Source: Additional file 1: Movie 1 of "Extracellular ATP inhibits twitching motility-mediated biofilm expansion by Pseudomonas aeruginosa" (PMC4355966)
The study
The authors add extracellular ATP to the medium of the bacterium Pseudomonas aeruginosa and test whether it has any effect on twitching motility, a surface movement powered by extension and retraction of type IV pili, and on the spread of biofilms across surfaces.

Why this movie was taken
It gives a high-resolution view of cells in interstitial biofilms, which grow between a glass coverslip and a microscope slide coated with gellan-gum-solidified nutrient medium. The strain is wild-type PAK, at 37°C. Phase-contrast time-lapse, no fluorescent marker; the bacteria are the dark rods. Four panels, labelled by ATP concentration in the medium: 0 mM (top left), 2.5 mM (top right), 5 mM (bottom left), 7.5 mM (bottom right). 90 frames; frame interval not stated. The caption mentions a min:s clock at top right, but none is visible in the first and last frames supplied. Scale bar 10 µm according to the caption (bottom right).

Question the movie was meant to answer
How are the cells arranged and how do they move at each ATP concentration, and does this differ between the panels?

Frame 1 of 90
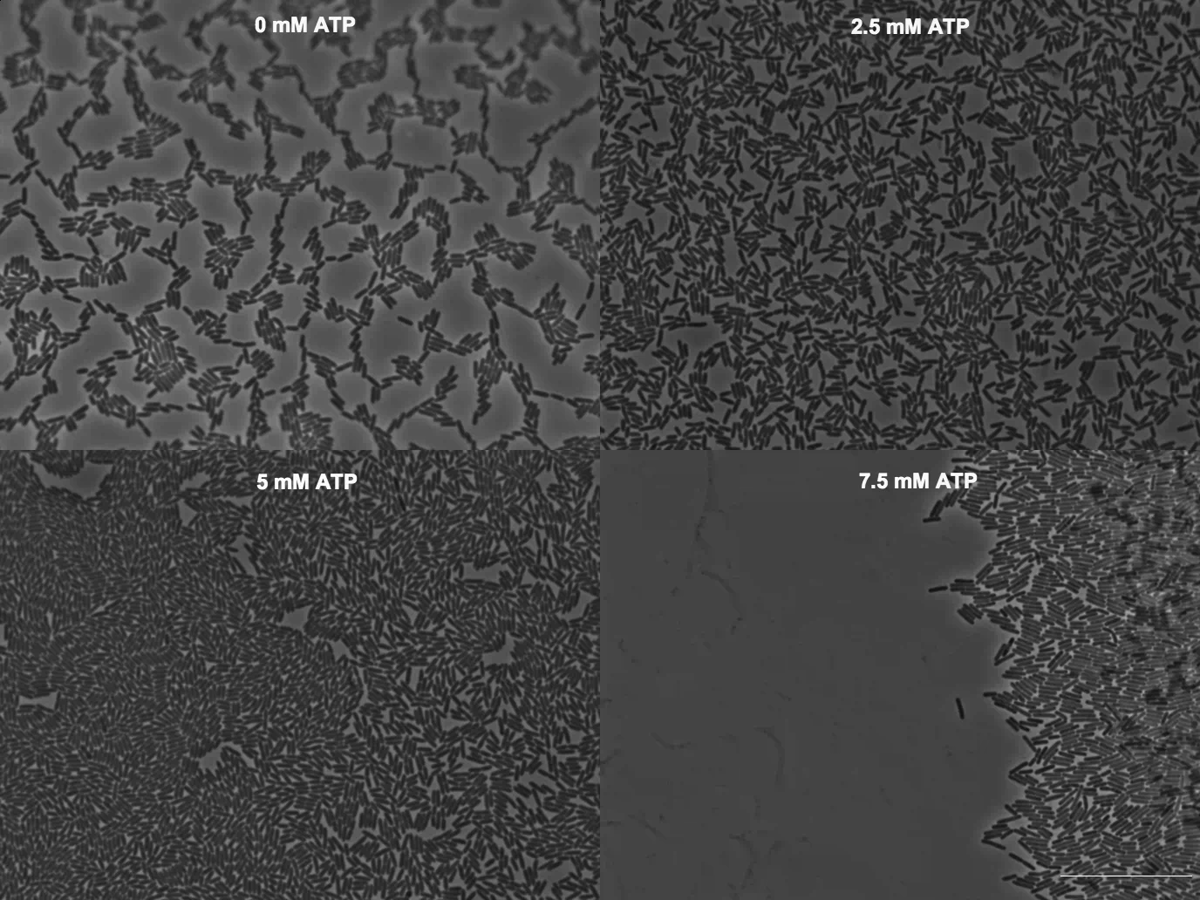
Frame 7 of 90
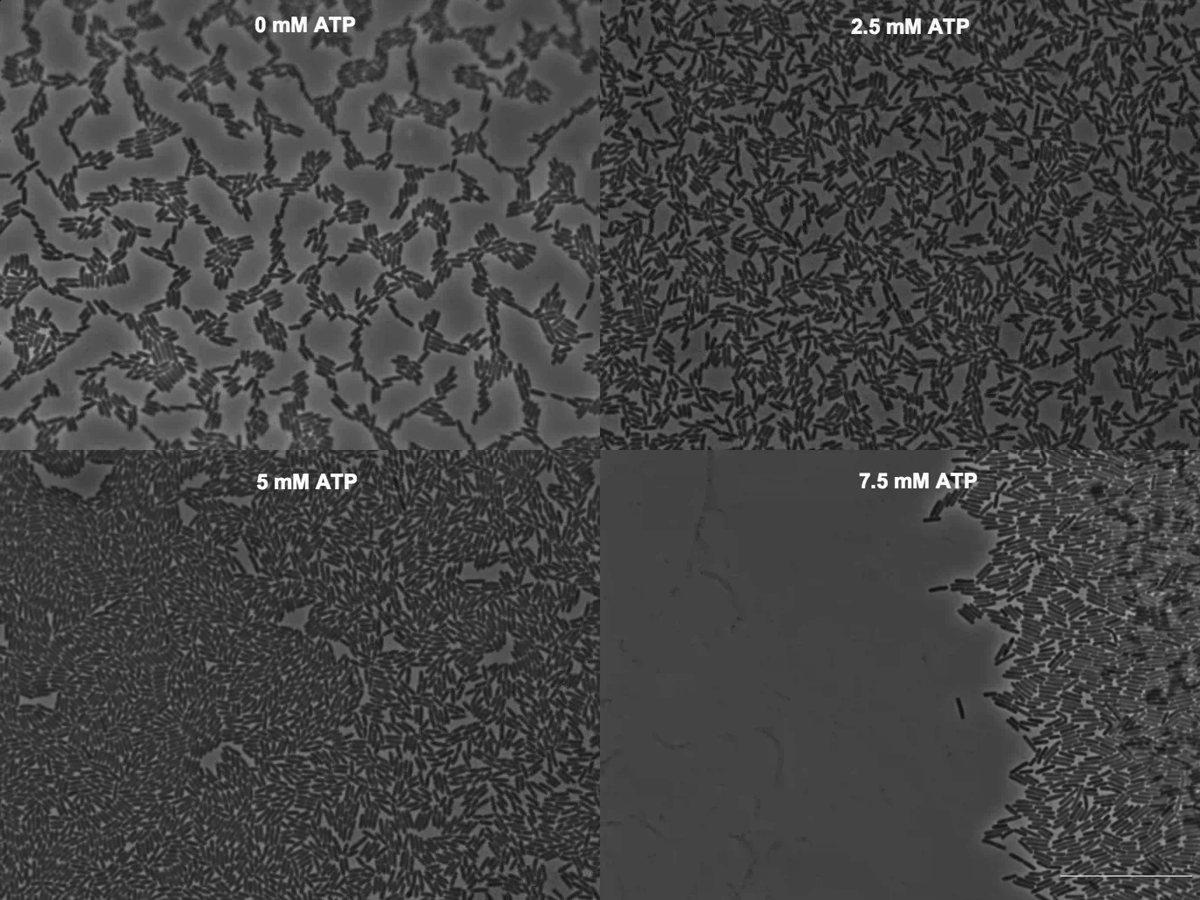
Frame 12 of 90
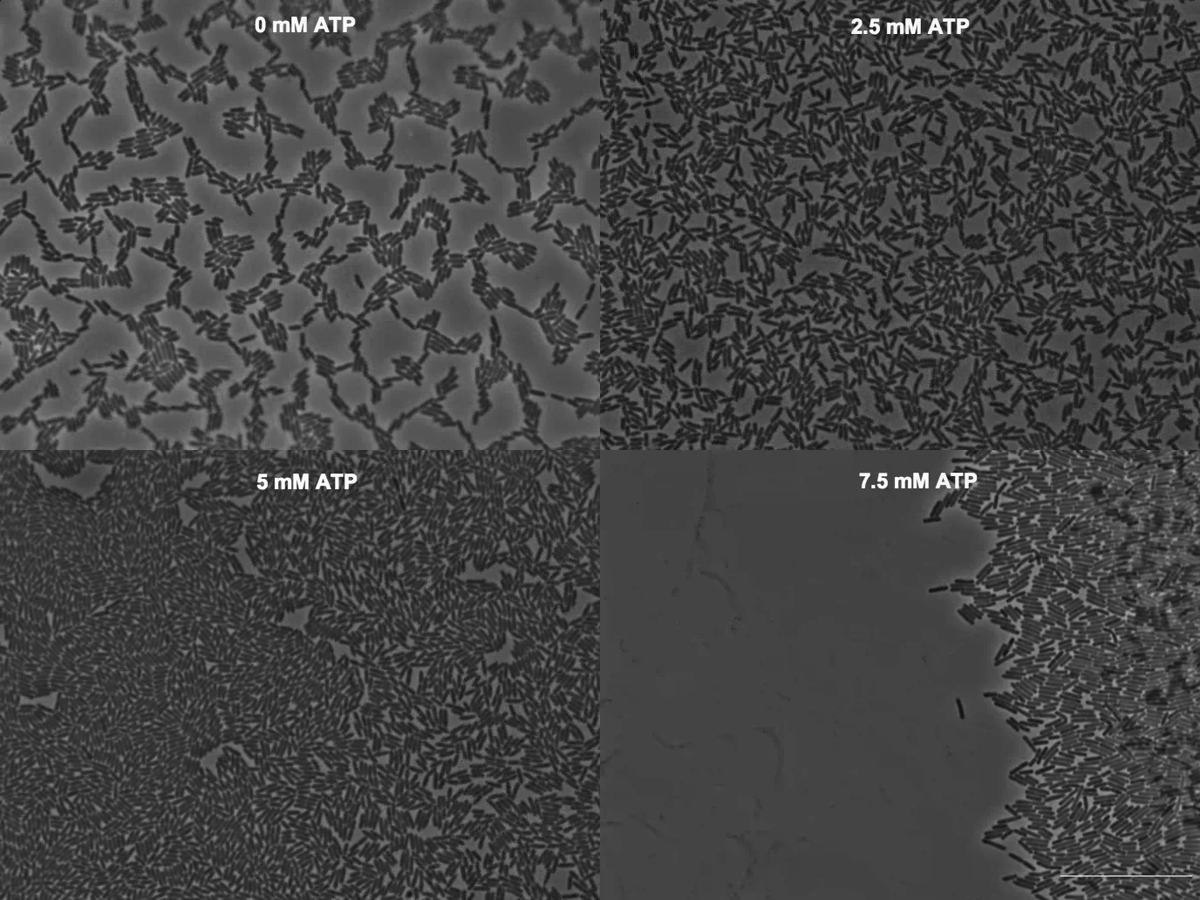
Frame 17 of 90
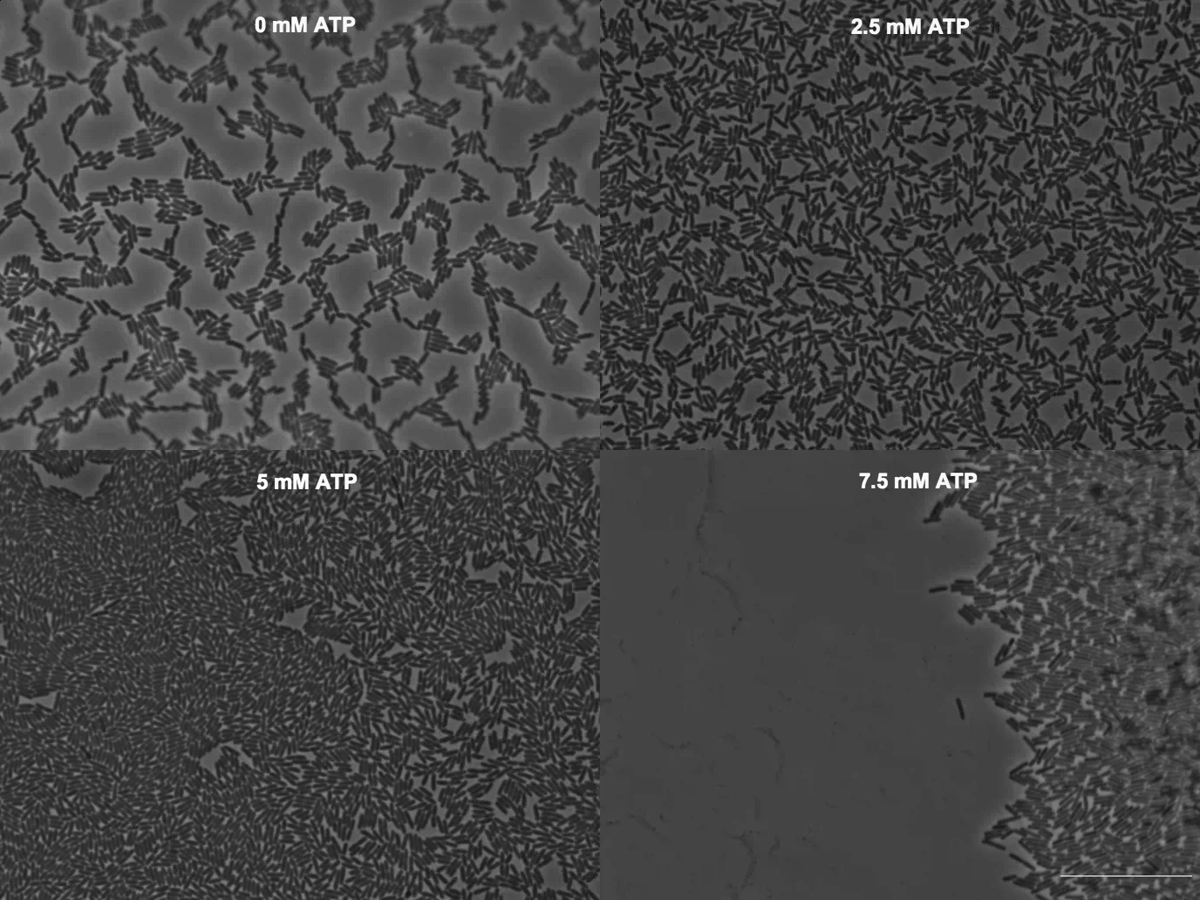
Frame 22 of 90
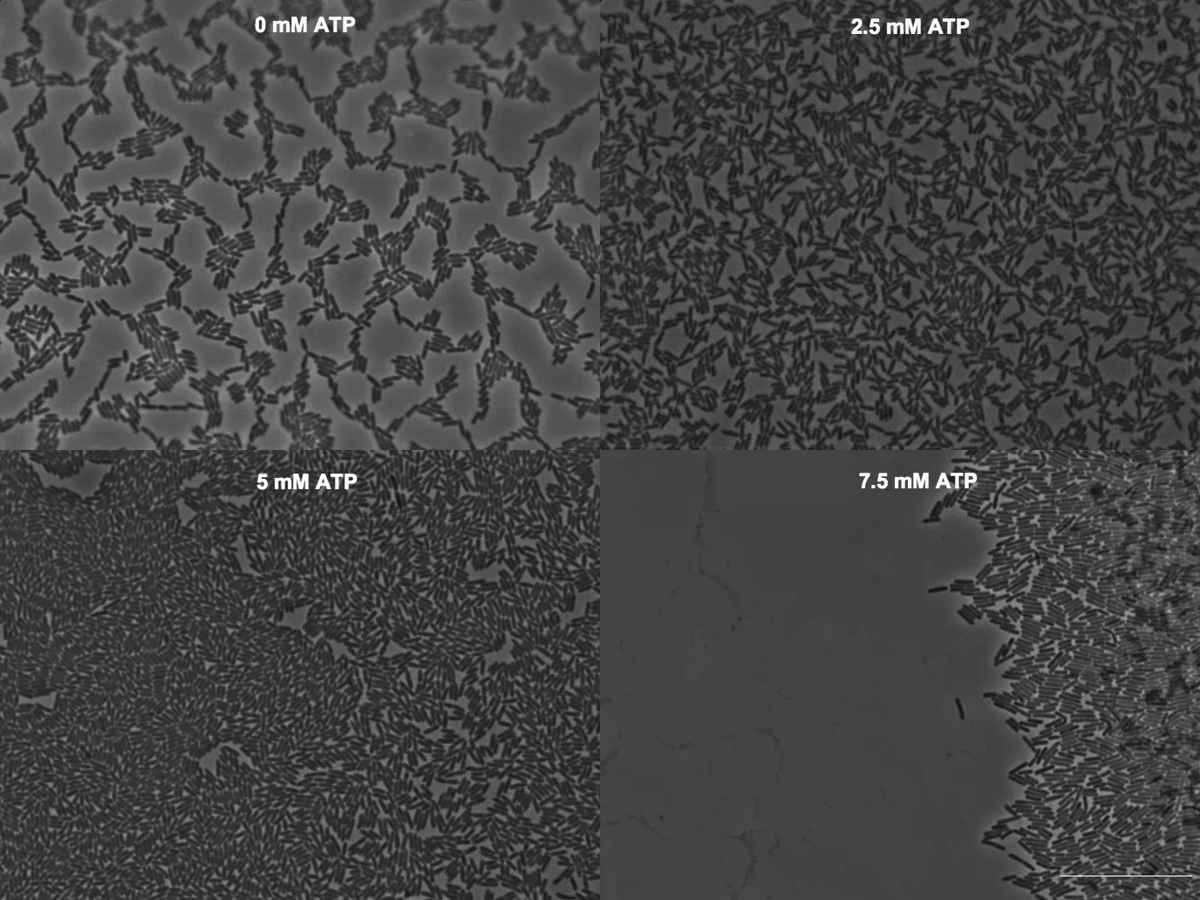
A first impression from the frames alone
Vigorous individual movement with no shared heading and no trails at 2.5 mM. Rods at 2.5 mM change place about three times as often as those at 0 mM (about half against about 15 percent after three frames, from the notes' sampling), yet they form no continuous trails and show no common direction. Inference: added ATP could weaken the cohesion or guidance that organises cells into a lattice, so cells move more but transport less collectively. If so, colony spread and single-cell mobility could respond in opposite directions, and a bulk expansion assay would misread one as the other. Cation chelation loosening matrix or extracellular DNA is one possible route. Colony position is a serious alternative, because an even sheet may simply be a different zone from a lattice.

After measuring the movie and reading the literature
ATP-treated bacteria shuffle busily without forming trails
In the one field filmed at 2.5 mM ATP the bacteria form an even, trail-free sheet and rearrange two to three times as much as in the one ATP-free field, which the paper already describes in words as movement without coordination, and the films cannot separate ATP from place in the colony.

The tests that would settle the cause could not be run. There is one field per dose, Methods give no distance from the edge, and touching rods defeated single-cell tracking. What follows describes these fields only.

The contrast is real. At 0 mM, cells lie in strands and compact clusters around large gaps; at 2.5 mM they form an even monolayer with small gaps. After three frames 33% of cell area at 2.5 mM no longer matches itself, against 10% at 0 mM; the motionless 7.5 mM field reads zero. All 60 tiles at 2.5 mM exceed the 0 mM median. Crowding is not the reason: at equal local cover the values remain about 0.33 and 0.10. Using only the sharply focused part of the 0 mM panel reduces the ratio to about 2.4-2.5.

Several measurements cut the claim down. Over a single frame, equal fractions of matched points move, 5.1% and 5.3%; adding unmatched points gives only 1.65 times more. Thus the threefold figure is rearrangement, not speed. Eighteen of 60 tiles at 0 mM exceed the quietest 2.5 mM tile, and only 33 of 60 tiles at 2.5 mM exceed the busiest twentieth of sharp 0 mM tiles. Common heading is absent at 2.5 mM (0.16), but also at 0 mM (0.19), although the method detects directed rafts in Movie 2 (0.59). Traffic at 2.5 mM retains some fixed busy spots.

Position is a live rival. Inside the single 5 mM field, turnover runs from zero to 37% across the frame; 13 of 60 tiles exceed the 2.5 mM median and 27 fall below the 0 mM median. Untreated biofilms also change texture from interior to edge. I think ATP probably removes the lattice, since Figure 1A and the text agree, but that it raises individual mobility is less likely than not.

The proposed route is untested and poorly supported. AMP-PNP, ADP, GTP and UTP did not reduce expansion, which weighs against simple chelation, and removing extracellular DNA is reported to make movements rarer. Nor does spread clearly fall at 2.5 mM: area is about 64 against 74 mm2.

The source paper already says cells at 2.5 and 5 mM keep moving, lose coordination, appear random and lose the lattice. What remains is a number, a density control and a missing heading difference. Interest is low.

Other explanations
1) Colony position or age (about 0.45 as main cause of the turnover ratio; untested). For: strong gradients within the 0 and 5 mM fields, neither the 0 nor the 2.5 mM field shows an edge, and untreated biofilms in Fig 3B differ visibly in texture between main colony, interior and edge. Against: Fig 1A shows a fine network well behind the 0 mM edge.
2) Crowding/geometry. Local density alone: tested, comes out against (about 0.10 vs 0.33 at equal cover), about 0.05. Confinement in strands and clusters, which leaves few ways to rearrange: about 0.35 as contributor, untested; in the a check overlays clusters are still and strands move, and matched mover steps are similar (2.2 vs 2.8 px).
3) Cation chelation softening gellan or matrix (about 0.1; untested here). For: gellan and eDNA matrices bind divalent cations (general knowledge). Against: AMP-PNP, ADP, GTP and UTP discs did not reduce expansion while ATP, dATP and CTP did; those discs tested expansion, not lattice form at 2.5 mM.
4) Loss of eDNA (about 0.05). For: DNaseI abolishes network and coherence. Against: it makes cell movements less frequent, opposite in sign to the turnover.
5) Imaging artefact (about 0.03 for the whole effect): drift, blur and refocus checked. Defocus of the upper 0 mM panel does inflate the ratio, from about 2.4-2.5 to about 3.

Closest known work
Nearest: PMC4355966 (source, opened): same observation in words; what is left over is the measured turnover ratio, the density match, and the finding that the 0 mM field has no more common heading than the 2.5 mM one. PMC4306409 (opened, passages): review stating DNaseI abolishes the interstitial network and coherence; same loss, but movements become less frequent and the agent differs. The primary eDNA paper PMC3710876 was not in the collection. PMC5253354 (opened, passages): furrows guide cells and narrow artificial furrows impede expansion; no ATP. PMC11868832 (opened, passages): pilU loss slows cells and colony expansion together; not a reversal. PMC10259483 (opened, passages): stiffness changes twitching speed and colony structure; no ATP. Recalled lead only, not found by search: hyperpiliated cells that move faster but spread slower in crowds.

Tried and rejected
Single-rod segmentation recovered only about 40-90 rods per panel because touching rods merge; no MSD or contact lifetime. Optical matching as a speed measure: equal mover fractions but unequal match loss, so it is reported as evidence against and used mainly for direction. Scale bar and clock were not recovered, so no absolute speeds. Raw frame difference depends on contrast and cover. Density as the cause: rejected at matched local cover. Drift, blur and refocus as the whole cause: rejected. Position match, cation add-back, DNase and pilus mutants cannot be tested with these files.

